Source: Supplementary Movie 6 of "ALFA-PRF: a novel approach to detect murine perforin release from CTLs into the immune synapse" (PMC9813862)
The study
The authors put a short ALFA tag on mouse perforin, the pore-forming protein of cytotoxic T cells, and add a fluorescent anti-ALFA nanobody to the medium while live T cells contact a stimulating surface or a target cell.

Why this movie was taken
It is the empty-vector condition. The cells are mouse CD8 T cells (Prf1-/-.OT1, lacking perforin) transduced with Lifeact-mScarlet (red, actin) and an empty TagBFP vector, so they carry no ALFA-tagged perforin. The glass is coated with anti-CD3/CD28. Green is the FluoTag-X2 anti-ALFA Atto 488 nanobody, present in solution. Live TIRF, which shows only what lies close to the glass; single overlay panel. One frame every 5 min for 45 min (clock in min:s), refocused by hand before each image; cells were given about 3 min to settle before time zero. Scale bar 10 µm.

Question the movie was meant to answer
What do the actin and nanobody signals at the glass do over time in cells carrying the empty vector?

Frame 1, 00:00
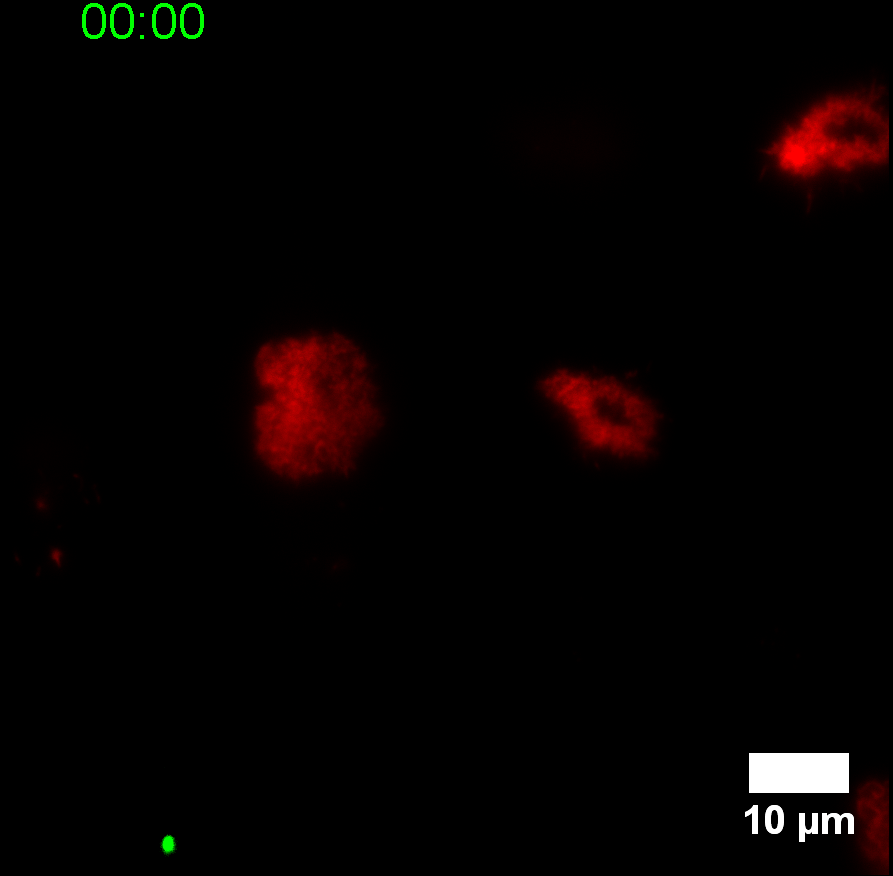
CD8 T cells kill by forming a synapse: T-cell receptor signalling drives branched actin outward into a spreading lamella, cortical actin then thins at the centre, and lytic granules dock there and release perforin and granzymes. Here anti-CD3/CD28 on the glass stands in for the target cell, Lifeact-mScarlet reports F-actin next to the glass, and the anti-ALFA nanobody waits in the medium to bind any exposed ALFA tag. These cells lack perforin and carry no tag, so they can still build synapses and probably still degranulate, but the nanobody should find nothing to bind. The movie therefore tests how much nanobody signal arises without its target.

About three minutes after settling, the cells are already at different stages of contact. One has spread to roughly 12 by 15 µm with actin across most of its footprint, while a smaller, elongated cell and a brighter one at the field's edge, which bears thin spikes, already have an actin-poor centre, consistent with early synapse clearance. Scattered faint actin spots elsewhere are probably protrusion tips of a cell just touching down, or membrane left behind. No nanobody signal is visible beneath any cell; the single compact spot lies on bare glass, probably an aggregate or debris.

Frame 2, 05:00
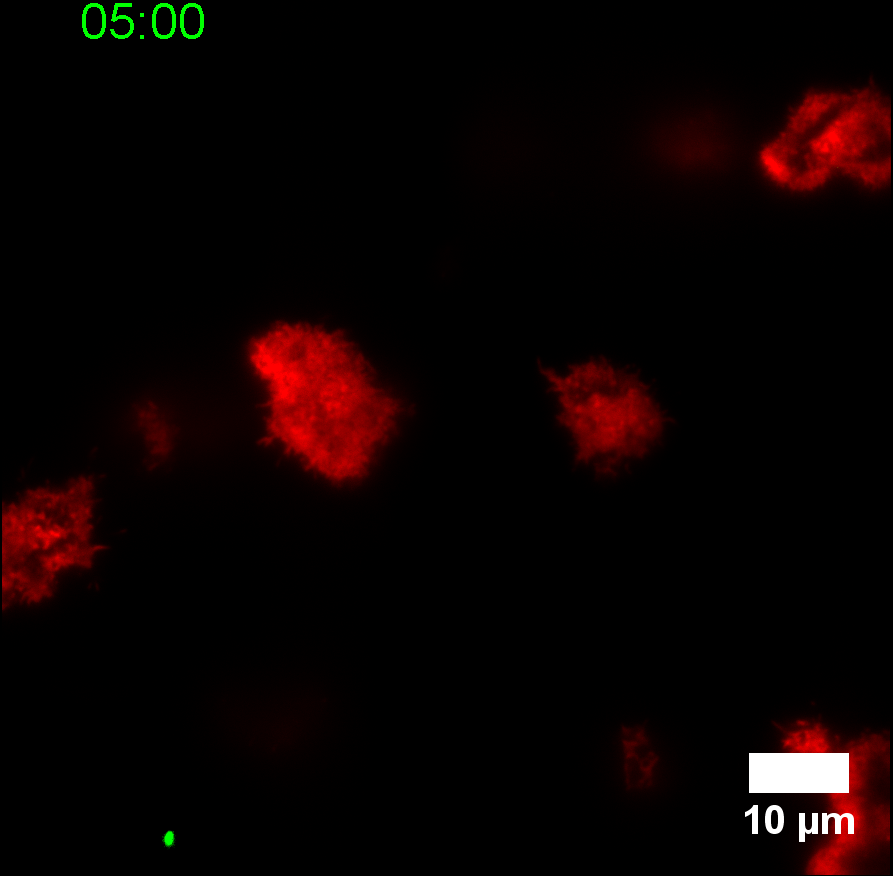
More T cells are engaging the activating glass, and the actin at existing contacts is being rebuilt rather than settling into stable rings. Where there were only scattered actin spots at the left edge, a cell now has a broad, ragged footprint with spikes, so those spots were most likely its first protrusion tips, not membrane left behind. Small, faint patches elsewhere are probably other cells just touching down, and the contact in the extreme lower corner has expanded.

The large cell has become more oblique and still carries actin across its whole footprint, now about 1.5 times brighter. The small and edge cells barely changed in brightness, so denser actin or closer adhesion is likelier than refocusing alone. The smaller cell has refilled its actin-poor centre and widened slightly into a ragged contact, so that clearing was transient, or was membrane briefly lifted off the glass. In other CTL studies, cortical actin recovers after granule release and halts further secretion [PMC8966475; PMC4448150], but release is not visible here. No nanobody signal appears under any cell, as expected without the tag.

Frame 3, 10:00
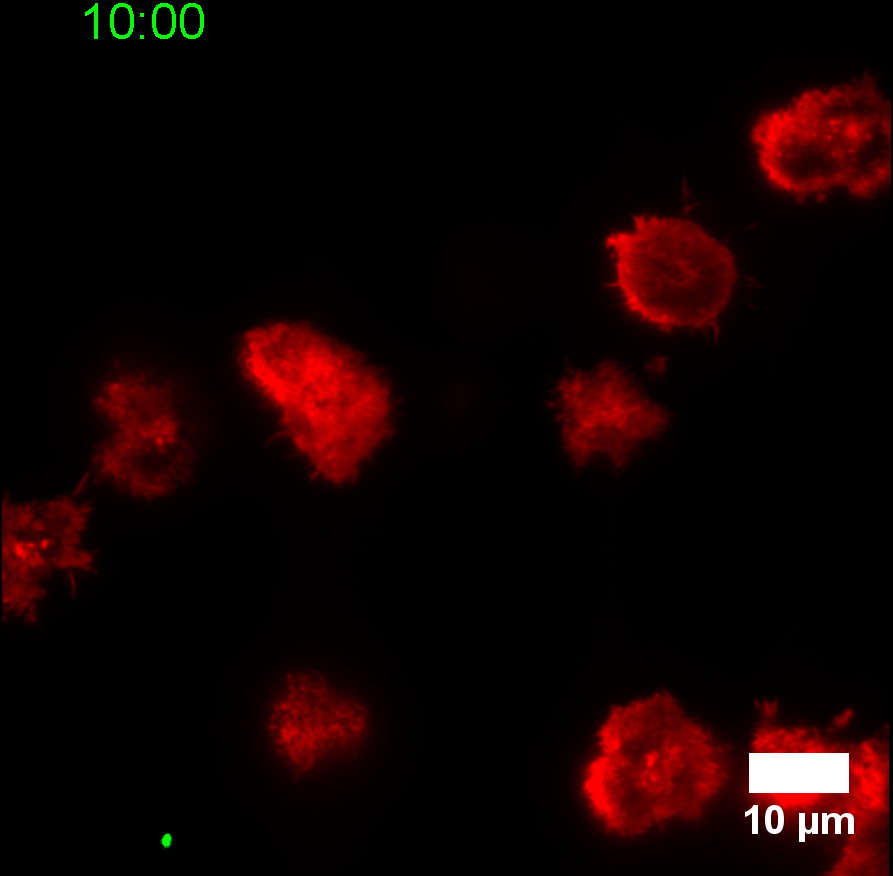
The T cells are now arriving and spreading in a wave, so actin-driven spreading on the anti-CD3/CD28 glass works without perforin. The faint patches from 05:00 were indeed cells touching down: the one near the lower corner grew from about 3 by 6 µm to a 13–15 µm footprint, and those at left and below have become broad, mottled contacts. Branched, Arp2/3-dependent polymerization downstream of the T-cell receptor probably pushes these edges outward.

One newcomer, near the upper-edge cell, already has a round synapse about 12 µm across, with an actin rim, thinner actin inside and fine spikes. Rim formation can therefore take under five minutes. The edge cell also has a stronger rim around actin-poor patches, whereas the large early cell stays actin-filled and so does the ragged small one, its brightness unchanged, so contact time alone does not set synapse stage.

Even beneath cleared areas, no nanobody signal appears; the spot on bare glass persists, as expected for debris or an aggregate.

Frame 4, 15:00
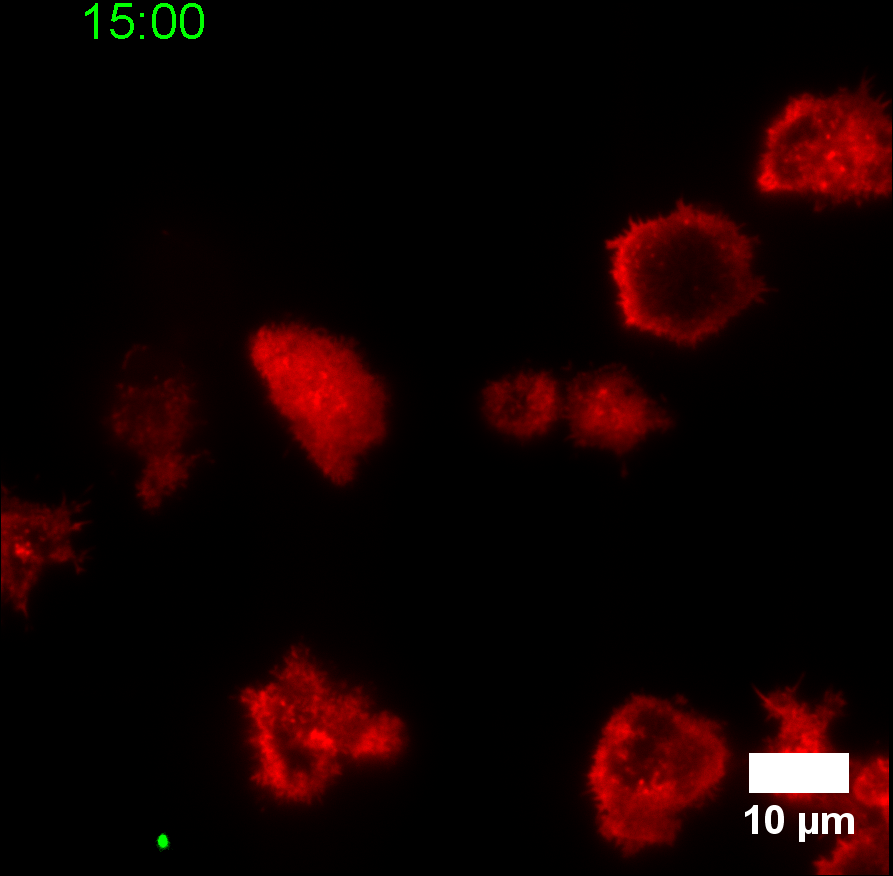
The round T cell near the upper edge has completed the classic synapse layout: its actin now forms a ring around a strongly depleted centre, while its footprint has grown from about 12 to 14–15 µm. Continued branched assembly at the rim probably drives this spreading. In other CTL studies, local PIP2 loss after TCR signalling lowers central actin, opening membrane to granules; a centre lifted off the glass could look similar.

The lower-corner cell is also clearing inside a rim, but retains central actin spots. The lower-left cell has widened from about 10 to 16 µm, with an uneven edge and an off-centre actin-poor patch, and a new contact about 8 µm wide has formed beside the small cell. The large cell stays actin-filled, and the dimming left-hand cell is probably loosening its contact, though refocusing could contribute.

The cleared synapses show no nanobody signal. Without the tag, that argues against nonspecific binding but cannot reveal whether granules were released.

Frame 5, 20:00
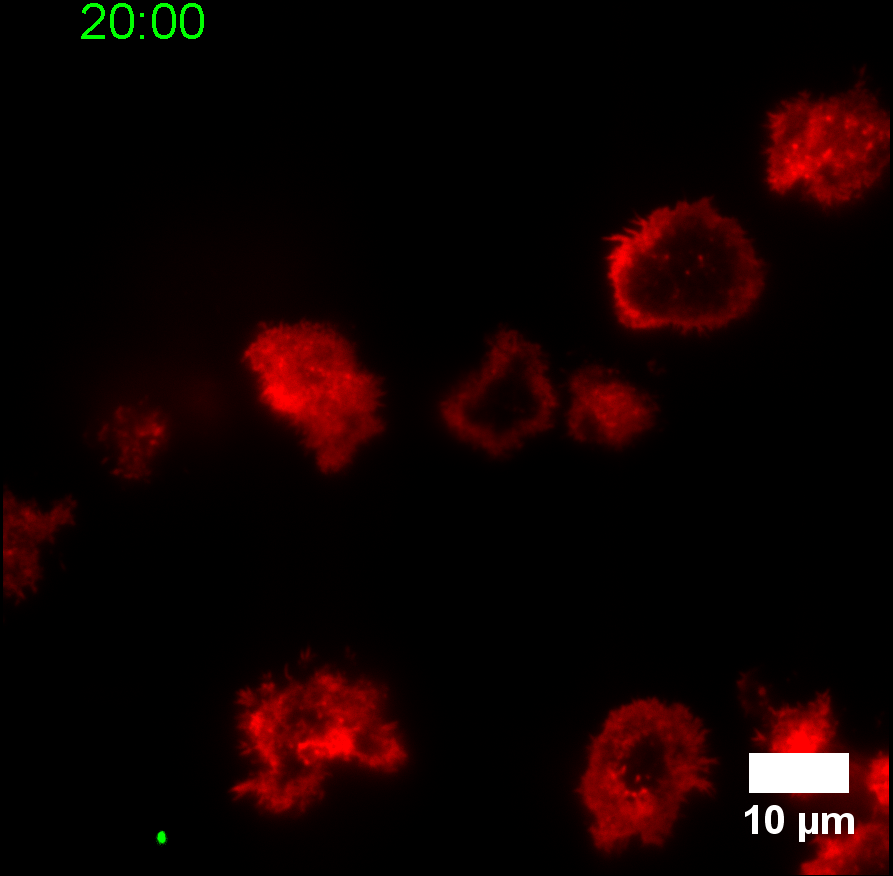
The newest contact, beside the small cell, has gone from touchdown to a cleared synapse within one interval. Its footprint has grown from about 8 to 12–13 µm, and its actin now forms a ring around a depleted centre, so outward growth and central clearing can proceed almost together. The round cell keeps its ring at about 15 µm with only a few central actin spots, showing that a cleared state can last at least five minutes. The lower-corner cell retains a smaller clearing inside a broad actin band.

Other contacts are reversing. The upper-edge cell has refilled its actin-poor patches and lost its rim, while the lower-left cell has pulled back its upper edge, leaving faint strands that are probably retraction fibres. The left-hand cell has shrunk from about 9 by 14 µm to a spotted patch about 9 µm across, supporting loosening of its contact over a focus effect alone.

No nanobody signal appears even beneath the newly cleared centre.

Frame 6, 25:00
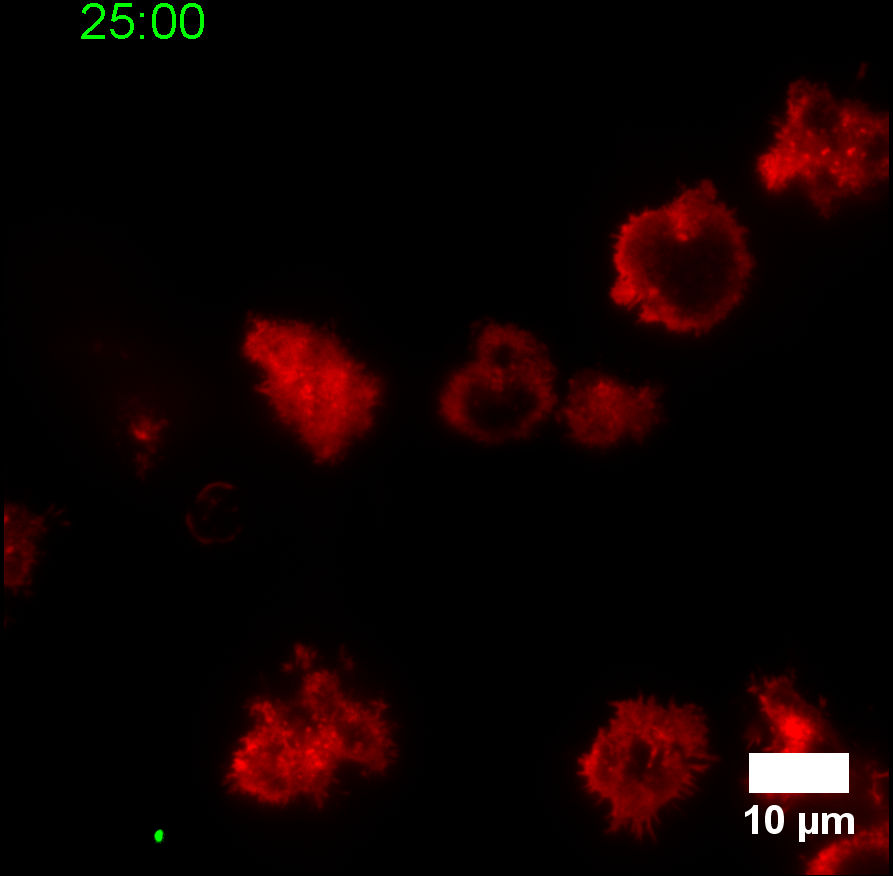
The established synapses are now being remodelled more than expanded, with actin re-entering cleared areas at local sites. The round cell keeps its ring at about 14 µm and has lost its central spots, but a tongue of actin now pushes inward from the upper rim. In the contact beside the small cell, an actin bridge separates a small upper clearing from a larger lower one. The lower-corner cell's clearing has narrowed, with fine strands crossing it and a spikier edge. Local polymerization probably drives this regrowth, though membrane settling back onto the glass could look similar.

The left-hand cell has shrunk to about 5 by 7 µm, further evidence that it is detaching, and the left-edge cell has withdrawn its arm, leaving faint strands. Between them, a thin, smooth, incomplete actin ring 5–6 µm across has appeared; it could be a cell or bleb just touching down, or a fragment.

Still no nanobody signal appears beneath any contact, including those cleared for 5–10 minutes.

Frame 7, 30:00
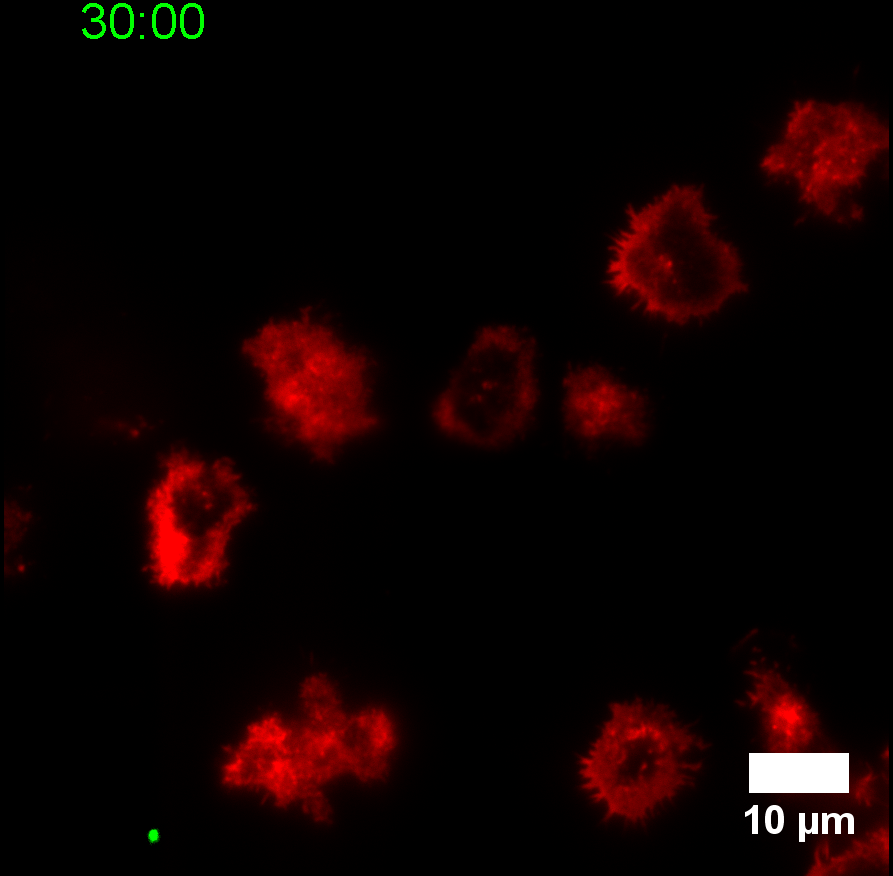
A new T cell has built a cleared synapse in under five minutes, so the surface still triggers synapses half an hour in. Its contact, about 10 by 14 µm, covers the site of the thin ring seen at 25:00, which was therefore probably its first touchdown. Actin is densest along one flank, around an off-centre clearing with a few spots, so assembly is probably uneven around the rim. It could also be the detaching left-hand cell re-landing nearby, since that contact is now only faint spots.

Actin regrowth elsewhere had different fates. The contact beside the small cell has lost its bridge and again has one clearing. In the round cell, actin has instead spread inward from one flank with bright spots at its front, so the clearing has narrowed and shifted toward the opposite side while the footprint became angular and slightly smaller. Renewed cortical polymerization probably drives this partial refilling. The lower-corner cell keeps its small clearing. The lower-left cell has drawn back into blunt lobes and the left-edge cell is fading, both probably loosening.

No nanobody signal appears beneath the new clearing or any other contact.

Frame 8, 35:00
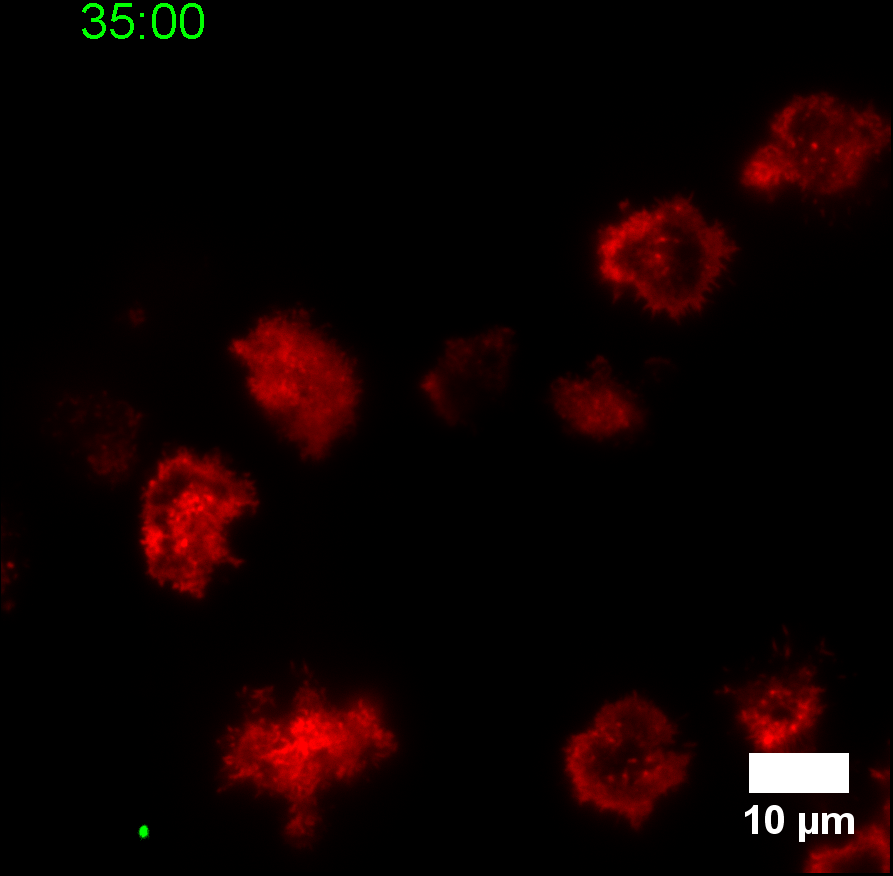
Central clearing is proving reversible, with individual synapses cycling through it out of step. The newest T cell, cleared at 30:00, has refilled its centre with mottled actin while its dense flank has broken up and one side has notched inward, so its clearing lasted under ten minutes. The round cell has also refilled most of its interior with actin and bright spots, leaving only a narrow clearing toward one flank, after a wide one from 15:00 to 25:00. Renewed cortical polymerization is probable, though membrane settling back onto the glass could contribute. In the opposite direction, the upper-edge cell has reopened a patchy actin-poor area dotted with spots, the lower-corner cell's clearing has widened, and the compact cell above the scale bar now has a small ring.

The contact beside the small cell has lost its ring and over half its total actin signal and is probably lifting off; the round cell brightens meanwhile, arguing against focus alone. The lower-left cell has frayed, leaving strands around a dense core. A faint patch about 9 µm wide has returned at the left-hand cell's site, suggesting renewed contact and making it less likely that this cell became the newest synapse.

Nanobody signal remains absent beneath all cells, including newly reopened centres.

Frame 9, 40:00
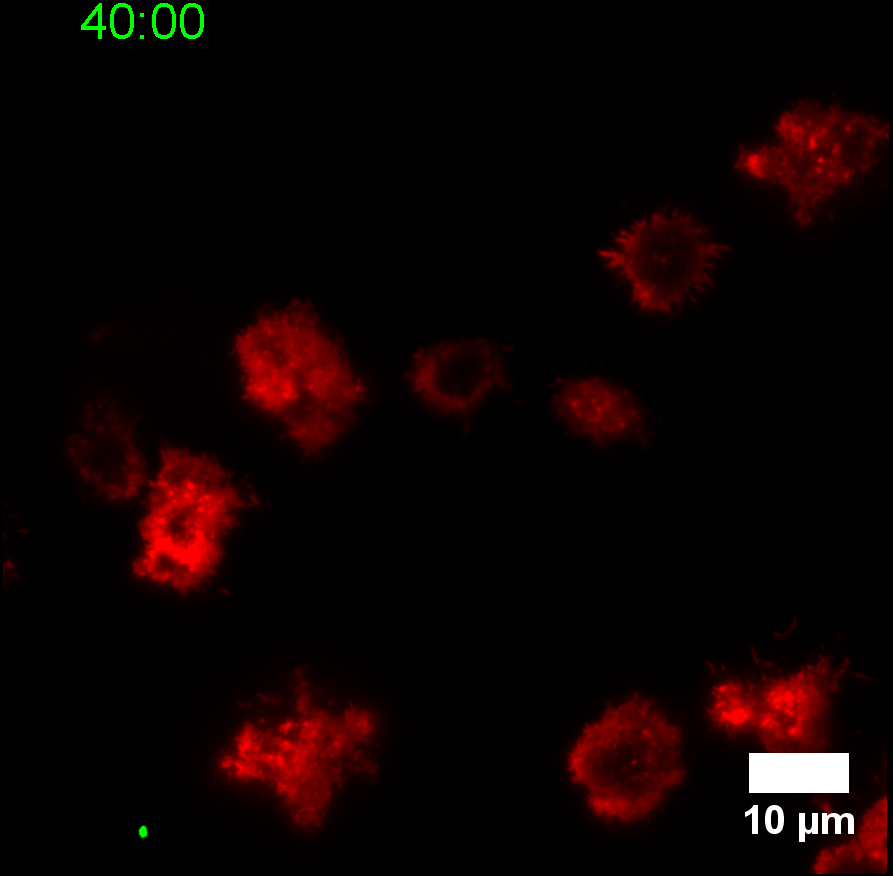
Synapse clearing is again proving reversible, and T cells can rebuild a contact after loosening it. The contact beside the small cell, which had lost its ring at 35:00, is again a closed actin ring about 8–10 µm across around a depleted centre. The left-hand cell has likewise gone from a faint patch to a dim rim, supporting re-engagement, probably through renewed TCR-driven assembly at the edge.

The round cell has reopened its centre after partly refilling it, and has lost most of its bright spots, but its main footprint has drawn in to about 10–11 µm, with radial spikes. These are probably retraction fibres or actin bundles exposed as the lamella withdrew. The lower-corner cell has smoothed its notched edge and keeps its clearing.

Elsewhere, the upper-edge cell has refilled with mottled actin, and the compact cell has replaced its small ring with two dense lobes. The newest synapse has two small openings separated by dense actin.

None of these contacts shows nanobody signal.

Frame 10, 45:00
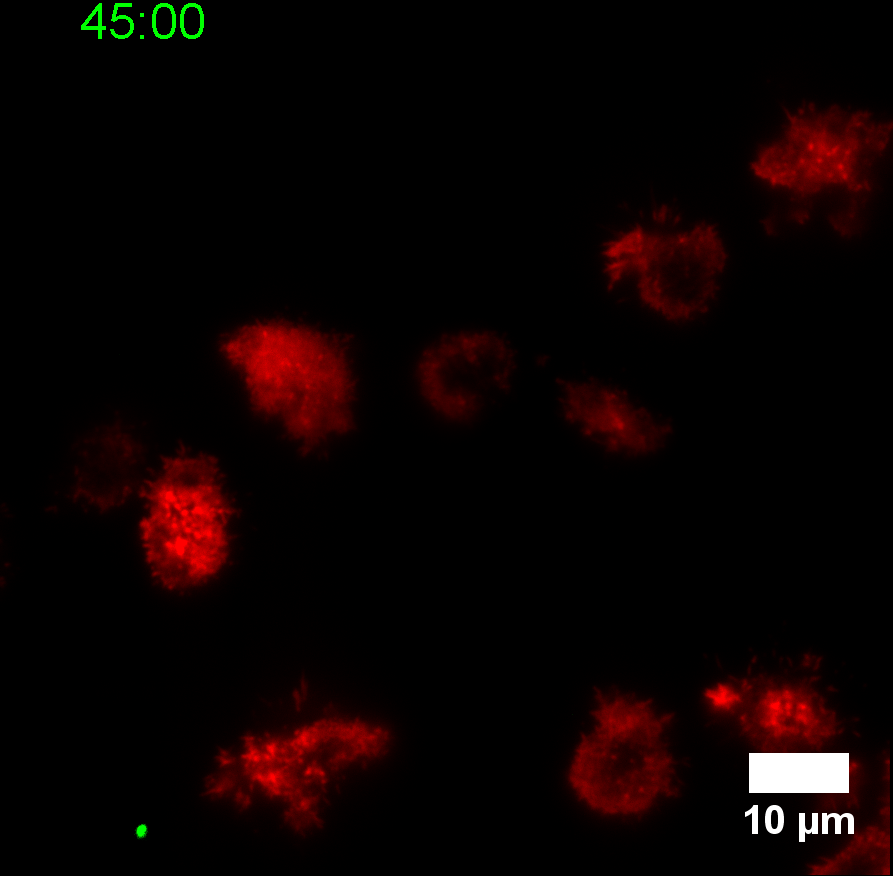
The T cells are still rebuilding their synapses at 45 minutes, without converging on one stable form. The newest synapse has closed both openings and become a compact oval, about 9 by 14 µm, filled with granular actin and fringed by short spikes. Renewed cortical polymerization probably filled it, although membrane resettling is possible. The contact beside the small cell keeps its depleted centre, but its ring has opened on one side, suggesting local actin loss or edge lifting.

The round cell has lost its radial spikes around most of the rim and gathered streaked actin into a side lobe beside its still-cleared centre. The lower-corner cell also stays cleared. The left-hand cell has dimmed again, so its re-engagement was weak at best; slight defocus could contribute.

Nanobody signal never appeared beneath any cell in 45 minutes, only at the spot on bare glass. Repeated clearing without the tag therefore produces no detectable nanobody signal, though degranulation itself remains untested here.

